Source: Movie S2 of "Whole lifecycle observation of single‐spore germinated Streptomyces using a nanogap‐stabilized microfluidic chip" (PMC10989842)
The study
The authors built a glass chip in which single Streptomyces spores are seeded in small liquid-filled microwells. Each microwell is surrounded by a 1.5 µm nanogap that opens to an air chamber, giving a stable water-air interface. Medium is supplied continuously from a main channel through a narrow joint. They use the chip to film growth and development under controlled conditions.

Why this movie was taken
It follows hyphae of Streptomyces coelicolor (strain M145) grown on the chip in nutrient-rich liquid YEME medium at 28°C, with attention to aerial hyphae, the hyphae in the air chamber. Single greyscale view from an inverted optical microscope; no fluorescent marker is described. The file opens with a title card. The methods give one picture per hour, but the interval for this movie is not stated separately; no clock or scale bar is visible in the frames supplied. The identification rests on the title card and the text, as the file caption is uninformative.

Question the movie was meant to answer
How do aerial hyphae grow over time, and how do they behave with respect to one another?

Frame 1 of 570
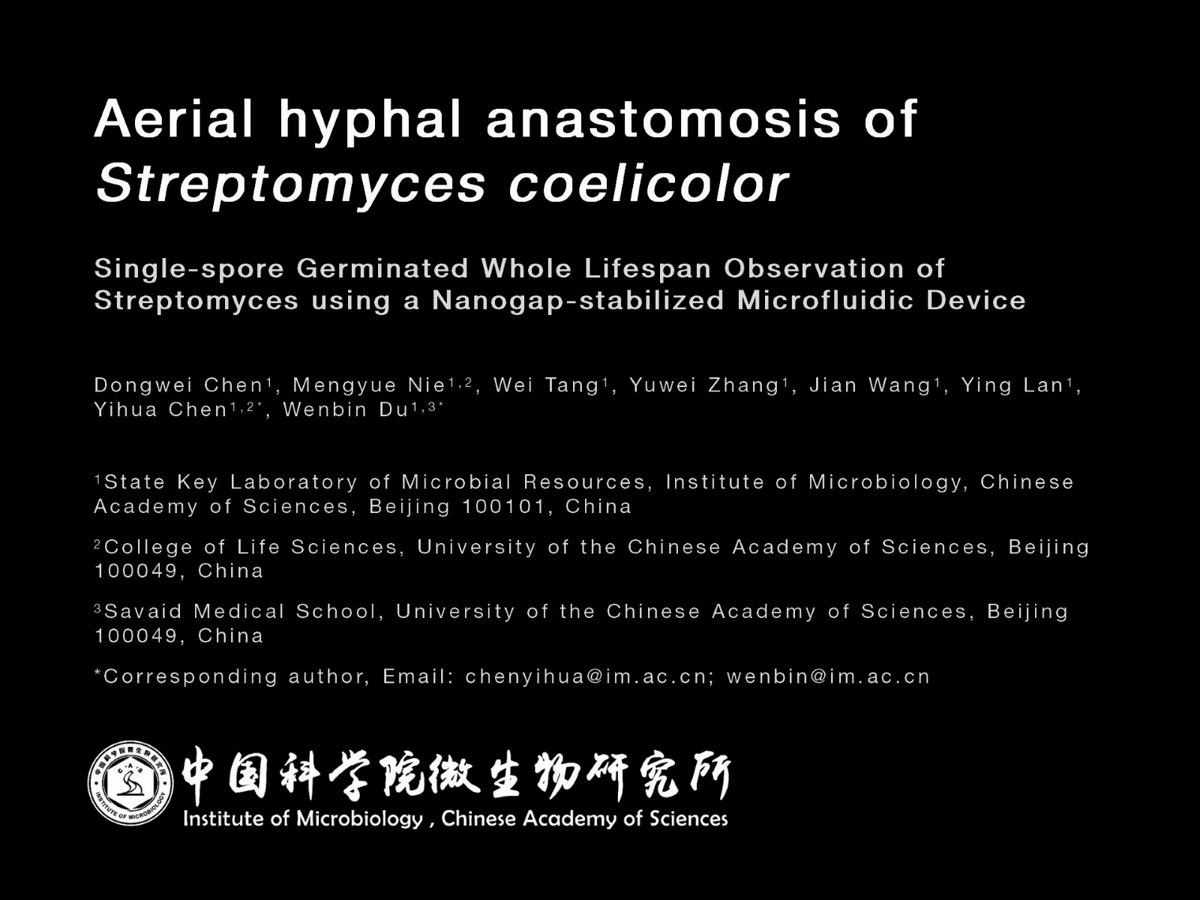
The organism is *Streptomyces coelicolor* M145, a filamentous bacterium that grows as a branching mycelium. From other work, a spore germinates into hyphae that extend only at their tips, where DivIVA-based complexes direct new wall synthesis and also mark future branch sites [PMC3297577]. Occasional cross-walls divide the vegetative hyphae into long compartments with many chromosomes. Later, some branches leave the liquid for air. Chaplins, and on some media SapB, lower the surface tension; chaplins also form the water-repellent coat, and rodlins add to it after the hyphae have emerged [PMC5314377]. Aerial hyphae still depend on the submerged mycelium for nutrients, and normally septate into spore chains.

Here the microwell should feed the vegetative mycelium with YEME while the nanogap gives branches a stable route into air. The movie asks how those branches elongate and what happens when they meet. The title card names the authors' answer, anastomosis, or hyphal fusion, which is well established in fungi but not a standard part of *Streptomyces* growth. Tips could instead cross, stick or stop on contact, and unlabelled images cannot by themselves prove that walls have opened or cytoplasm is shared.

Only the title card is visible, so the state of the colony, including whether aerial hyphae already exist, is still unknown.

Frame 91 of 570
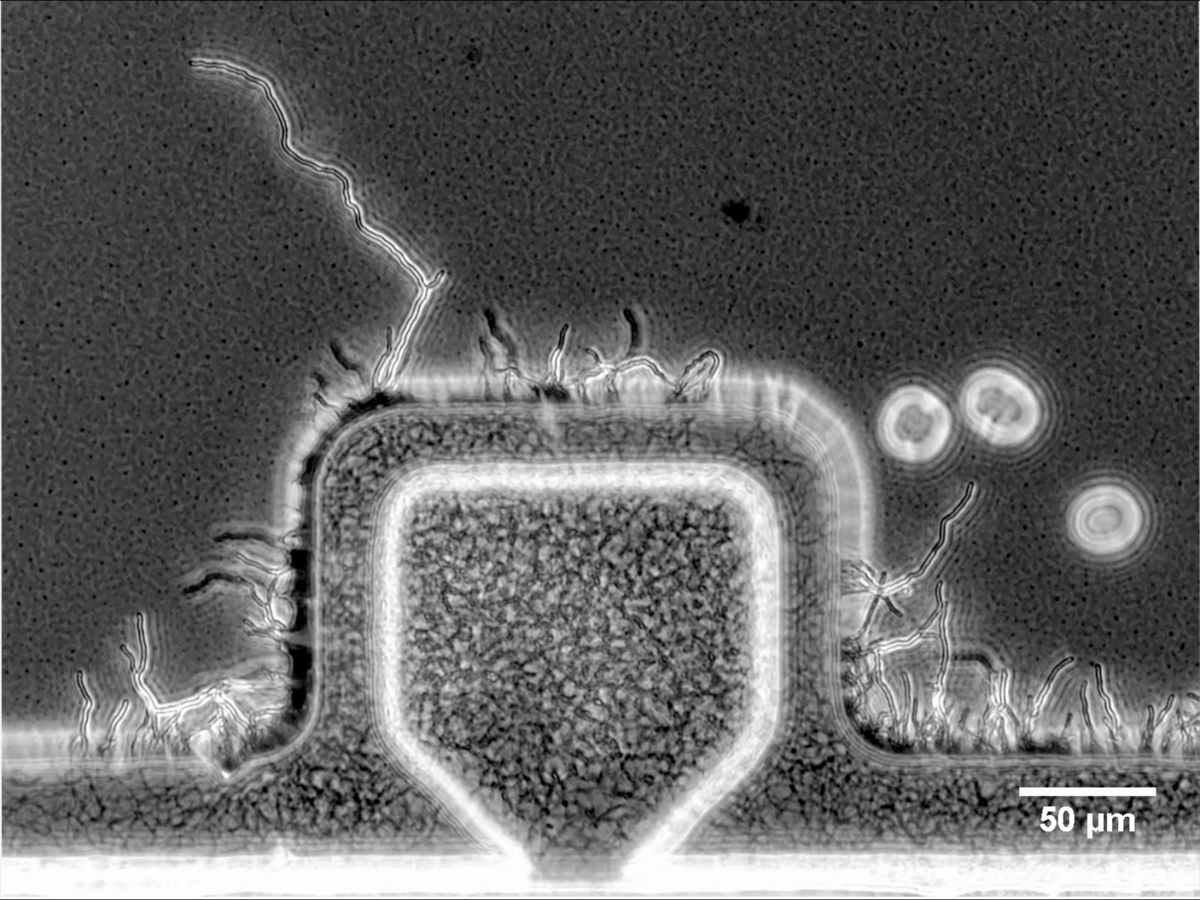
The colony has already passed from submerged growth to aerial growth. Vegetative mycelium packs the microwell and has spread through the surrounding nanogap to its air edge, where branches now project into the chamber. Most reach only about 10-35 µm, but one extends roughly 170 µm, with a short spur at its bend that is probably a side branch. That reach implies sustained supply from the fed mycelium, since air offers no nutrients. Emergence is patchy: clusters crowd the two inner corners, while one rounded shoulder remains bare despite mycelium beneath it, probably reflecting local differences in surfactant, coat proteins or wetting.

Some hyphae curve back or overlap near the rim. Their blurred neighbours lie at other depths, so crossings need not be contacts, let alone fusions. Spore chains are not resolved. The title card hid the preceding growth, so elongation rates cannot yet be measured.

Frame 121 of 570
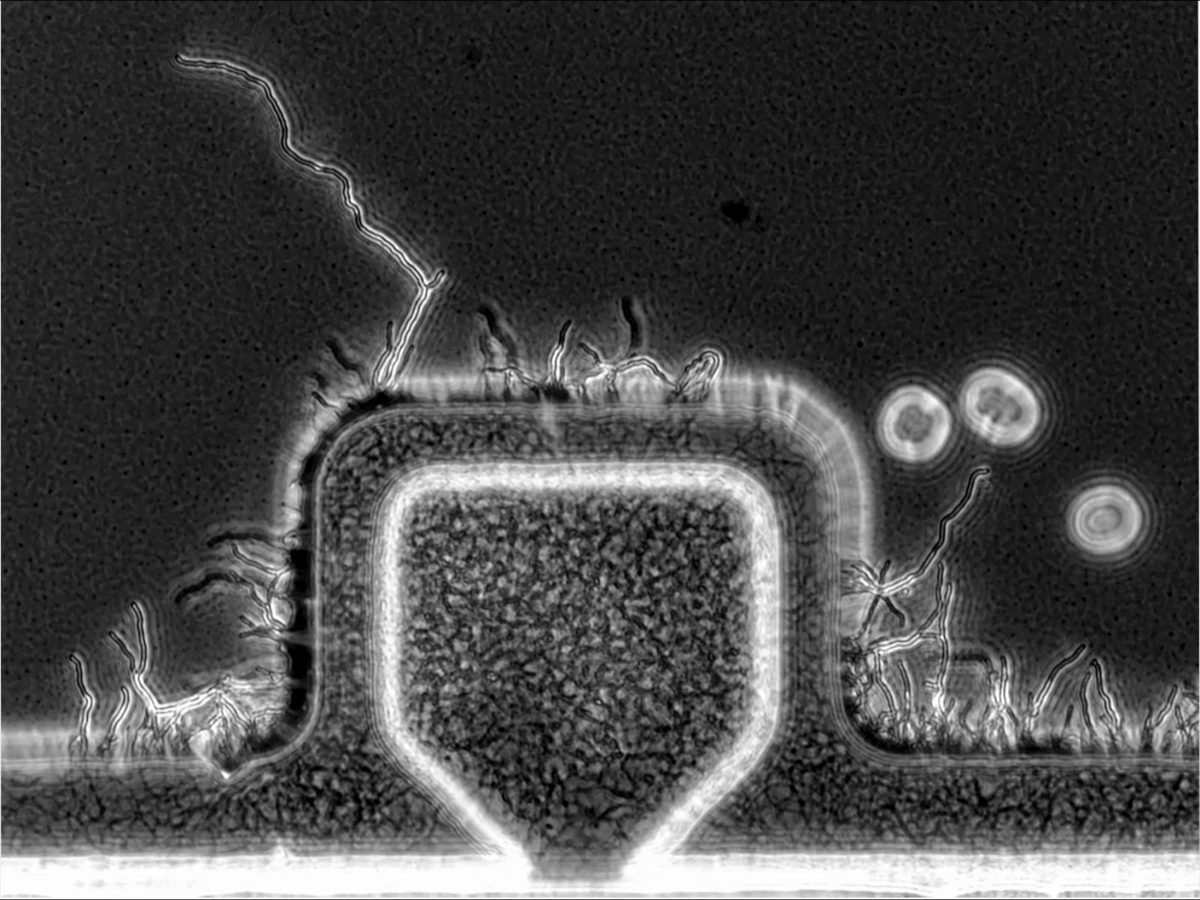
The aerial hyphae are still elongating at their tips, while the older shafts keep almost exactly the bends they had, as expected if new wall is inserted apically and the wall behind has set. Many tips gained roughly 4-8 µm, but a few barely moved. The roughly 170 µm hypha added about 5 µm, much like far shorter ones, so distance from the mycelium has not yet stopped its supply. Water and nutrients probably still reach its tip through the shaft, though a thin film on the glass could help.

Beside the right inner corner, a hypha arriving from the side meets an upright one, and two tips beyond their junction both continue, now side by side. That favours touching or crossing without growth arrest, and gives no sign of fusion. Farther along, two neighbours have grown close at their tips. A new short spur near the upright's base is probably a branch. The shoulder remains bare. These are two consecutive pictures, each held for 30 frames; if they are an hour apart, as the methods suggest, the tips grow about 4-8 µm per hour.

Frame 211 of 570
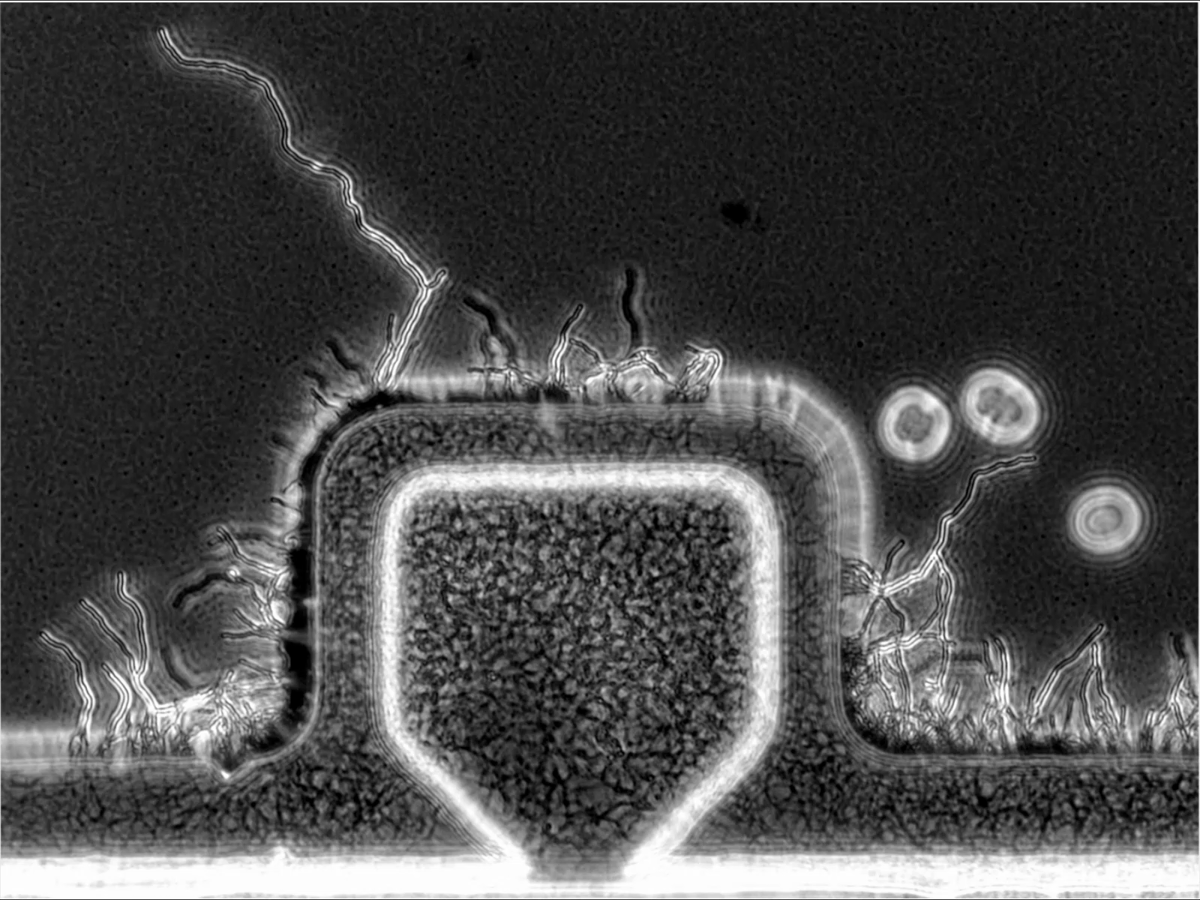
Aerial hyphae are now meeting one another, with more than one outcome. Beside the right inner corner, the upright pair reaches the flank of the long oblique hypha by the first new picture, and no tip emerges on the far side. Instead a sharp-ended second strand runs outward along the oblique hypha, about 13 µm from the contact by the end. It advances some 6 µm per picture, like a free tip, so an arriving tip has probably turned and followed its neighbour; a change in the oblique hypha's own wall or coat is the alternative.

Farther along, one of the two converging neighbours ends against the other's side, while its partner extends about 9 µm past the meeting point. A side branch near the corner reaches the upright's shaft and its tip then appears beyond it. Hyphae can therefore stop, follow or cross. Stopping and following fit the authors' anastomosis, but also adhesion by the hydrophobic coats or physical blocking; wall opening and exchange of contents are not visible.

Free tips still advance about 4-6 µm per picture. The oblique hypha gained about 17 µm, turning as it passed between the round bodies, probably droplets or posts. The longest added about 12 µm, slowing at the end; its spur is unchanged. The shoulder remains bare.

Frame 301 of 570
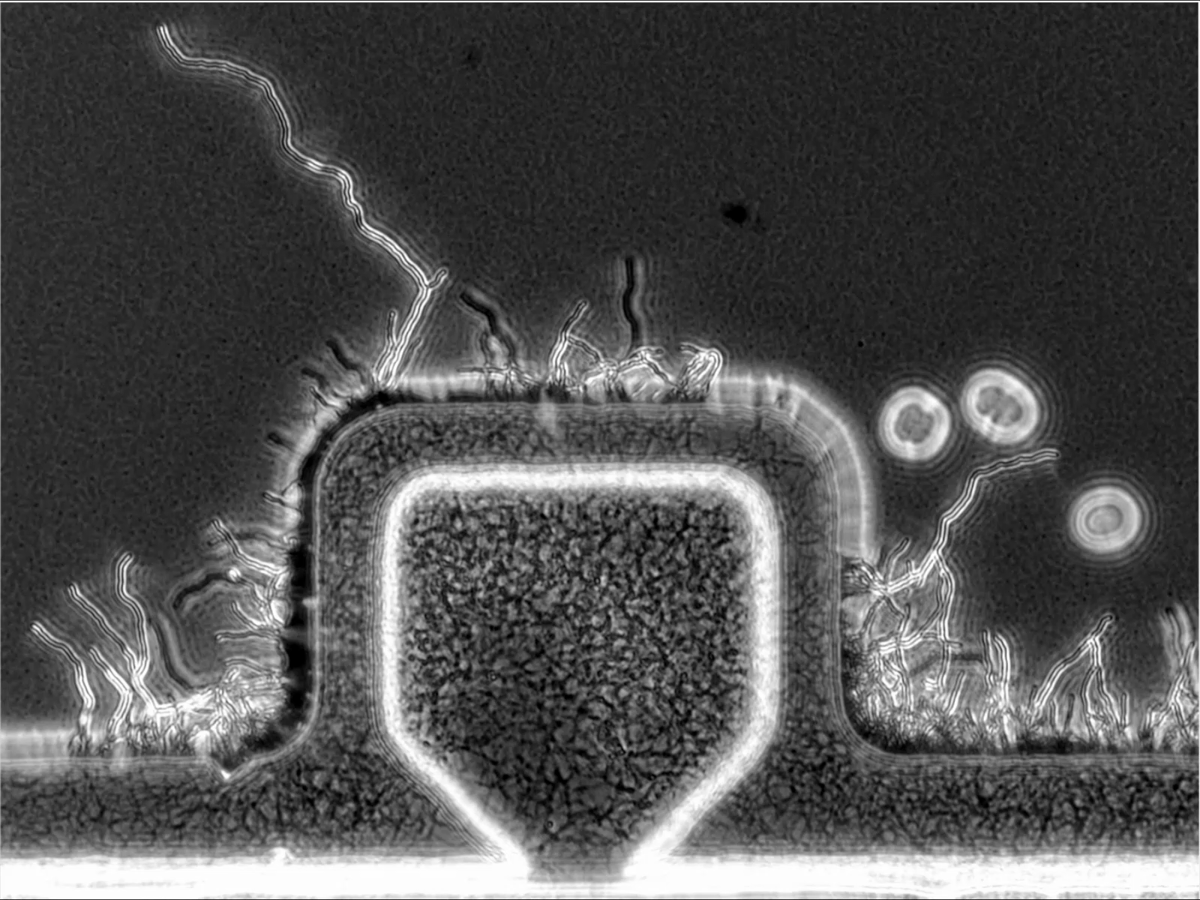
Aerial growth slows across the colony, short and long hyphae alike. Tips that had advanced about 4-6 µm per picture now average about 2 µm. The longest hypha gained only about 1 µm, the long oblique hypha about 9 µm, mostly early, and hyphae at the left inner corner about 7 µm, roughly half their previous gain. Because hyphae close to the mycelium slow too, transport distance cannot be the whole cause, though it may explain why the longest is worst affected. A shared fall in supply or humidity, or ageing of the tips, is more likely. In other work, aerial hyphae stop elongating before they septate into spores, but no septa are resolved here.

Farther along the right edge, the hypha that had outgrown its partner runs into the flank of a third hypha by the next picture, and no tip emerges beyond. The third adds about 5 µm at its own tip. Three hyphae are now joined in a chain, two of them ending on a neighbour's side.

The strand along the oblique hypha runs about 18 µm farther, so arrival there has not meant arrest. Lasting attachment is likely, but adhesion and fusion remain indistinguishable.

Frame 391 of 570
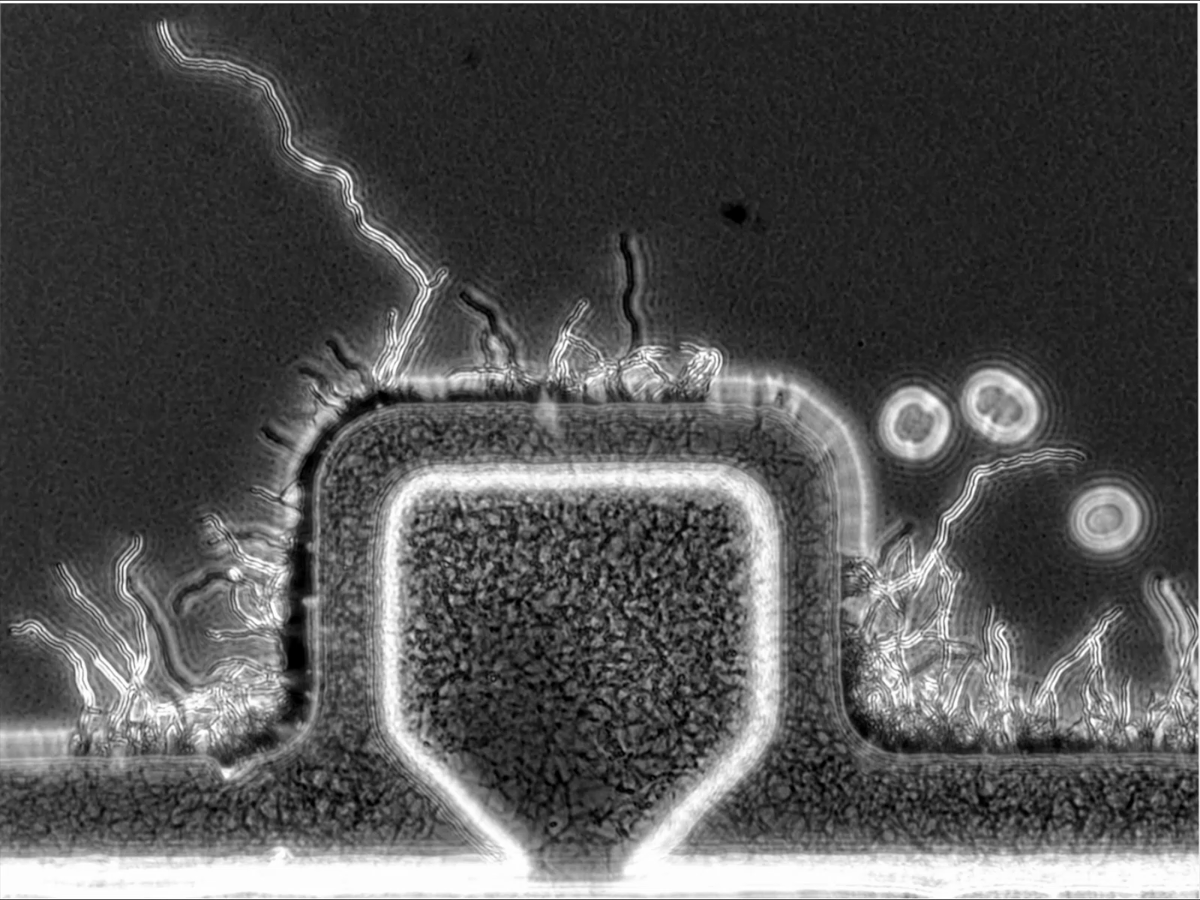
Growth stays slow but is set tip by tip. The longest hypha stands almost still for most of the interval, then gains about 1.5 µm in the last picture step, so its near-halt was a pause rather than the start of permanent arrest. Meanwhile free tips at the left inner corner added roughly 8-9 µm and an upright hypha on the top edge about 8 µm. The long oblique hypha added about 10 µm, half of it in the last step. The mycelium can therefore still feed aerial growth. No septa or spore chains are resolved.

A short hypha, probably a branch, has grown about 9 µm from the oblique hypha's shaft near the right inner corner, and its tip meets the tip of a neighbour that had already stopped. This closes a small loop, the first tip-to-tip meeting seen here. It is what anastomosis would look like, though adhesion would too.

The three-hypha chain farther along holds, and the third hypha adds about 4 µm beyond it. Below the upright pair's contact with the oblique hypha, a new tip emerges from the upright's outer flank, either a lateral branch or another hypha leaving the bundle. Contact has not silenced that shaft.

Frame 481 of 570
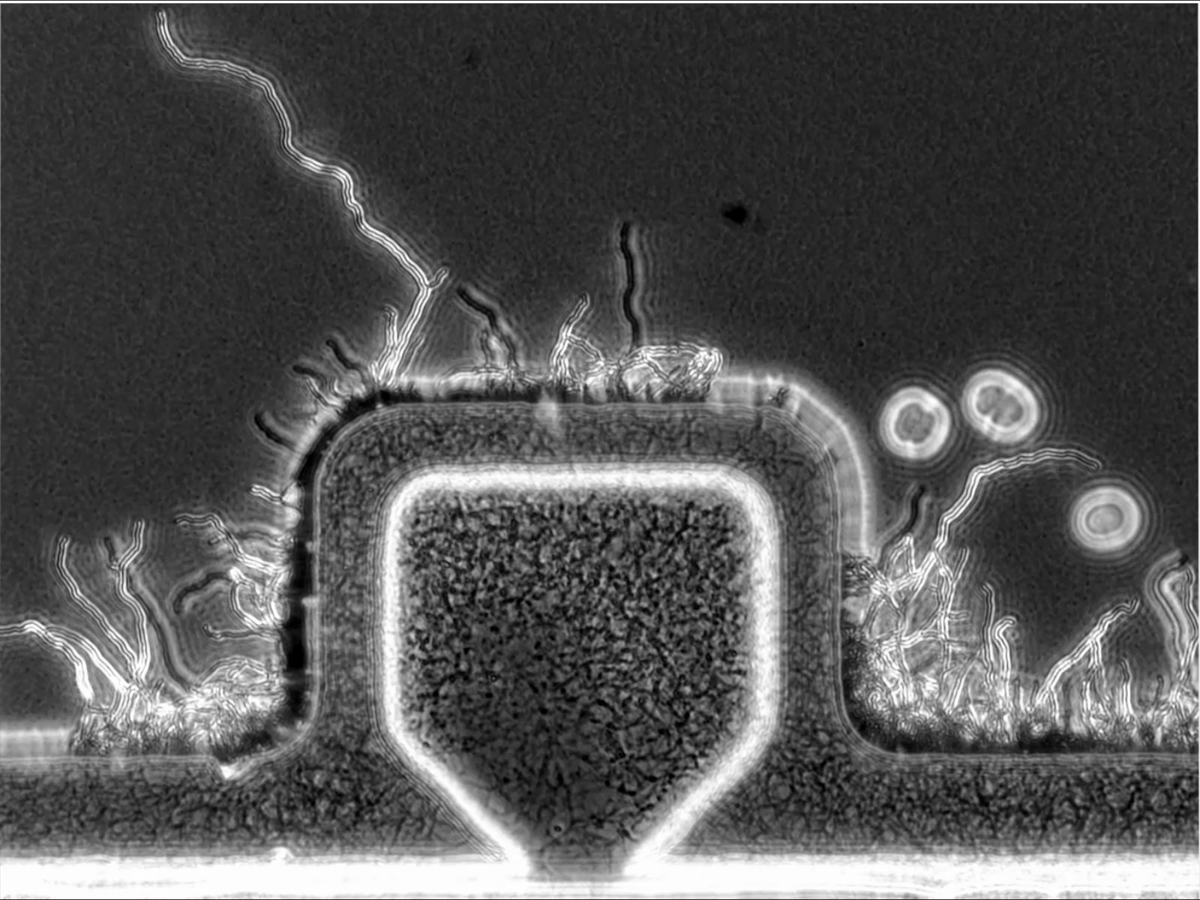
Aerial growth continues tip by tip. The longest hypha gains about 3 µm, spread over the interval, which argues against permanent drying or a final commitment to sporulation. Intermittent supply or pausing of the tip's wall-building machinery could explain its uneven growth. The oblique hypha added about 7 µm, two tips at the left inner corner about 9-11 µm, and a short hypha near the bare shoulder about 15 µm.

The left inner corner shows two different meetings. A hypha lying at another depth reaches the line of its neighbour and its tip appears beyond, apparently crossing without contact, so an overlap alone is not evidence of fusion. Nearby, a hypha meets the flank of the leftmost one, and a sharp-ended strand then continues along that shaft for about 7 µm. Here the arriving tip was followed right up to contact, so tracking along a neighbour is well supported.

The new tip on the upright's flank grows freely, by about 8 µm, and the small tip-to-tip loop stays closed. In the three-hypha chain farther along the right edge, the third hypha extends about 7 µm past the junction. This supports durable attachment, but shared cytoplasm remains unshown.

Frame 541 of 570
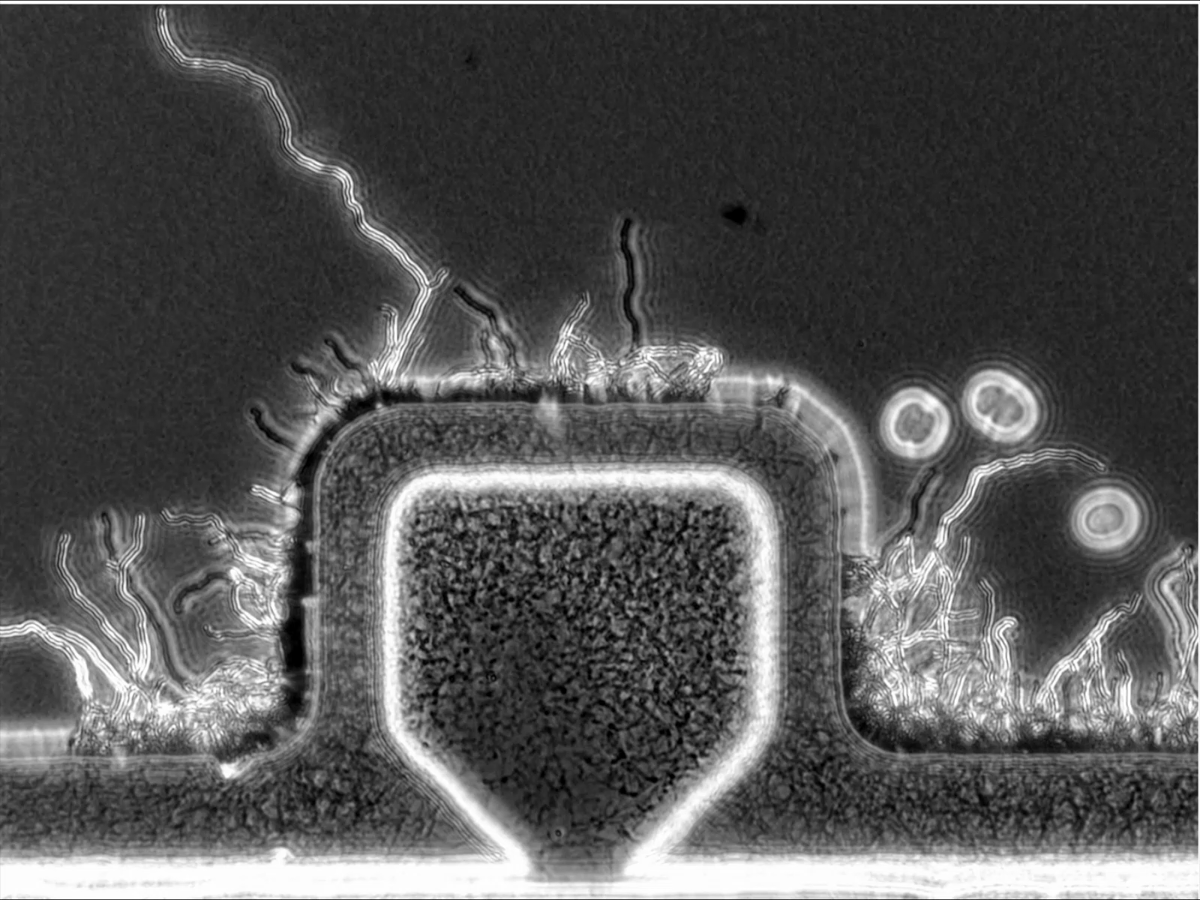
Aerial growth is dividing into tips that continue and tips that fade. Allowing for this shorter interval, the short hypha beside the bare shoulder, at about 9 µm, and two tips at the left inner corner, at about 6-9 µm, keep most of their former rate. Other tips slow clearly: two more at the left corner add only about 2 µm each, the oblique hypha about 1-2 µm as it curves over a round body, and the longest about 1 µm, its tip now close to the field edge. The medium-fed mycelium still supplies some tips, so a general failure of supply is unlikely. Ageing of older tips or local shortage is possible. Both long hyphae have slowed and recovered before, so this need not be maturation; no septa or spore chains are resolved.

In the right inner corner, a short sideways hypha lengthens by about 5 µm toward an upright neighbour's shaft but does not clearly reach it, and nothing shows that it senses its neighbour. At the left corner, the strand following the leftmost hypha runs on to the field edge.

The three-hypha chain farther along holds while the third hypha adds about 2-3 µm beyond it. The bond is durable, but adhesion and anastomosis remain indistinguishable.

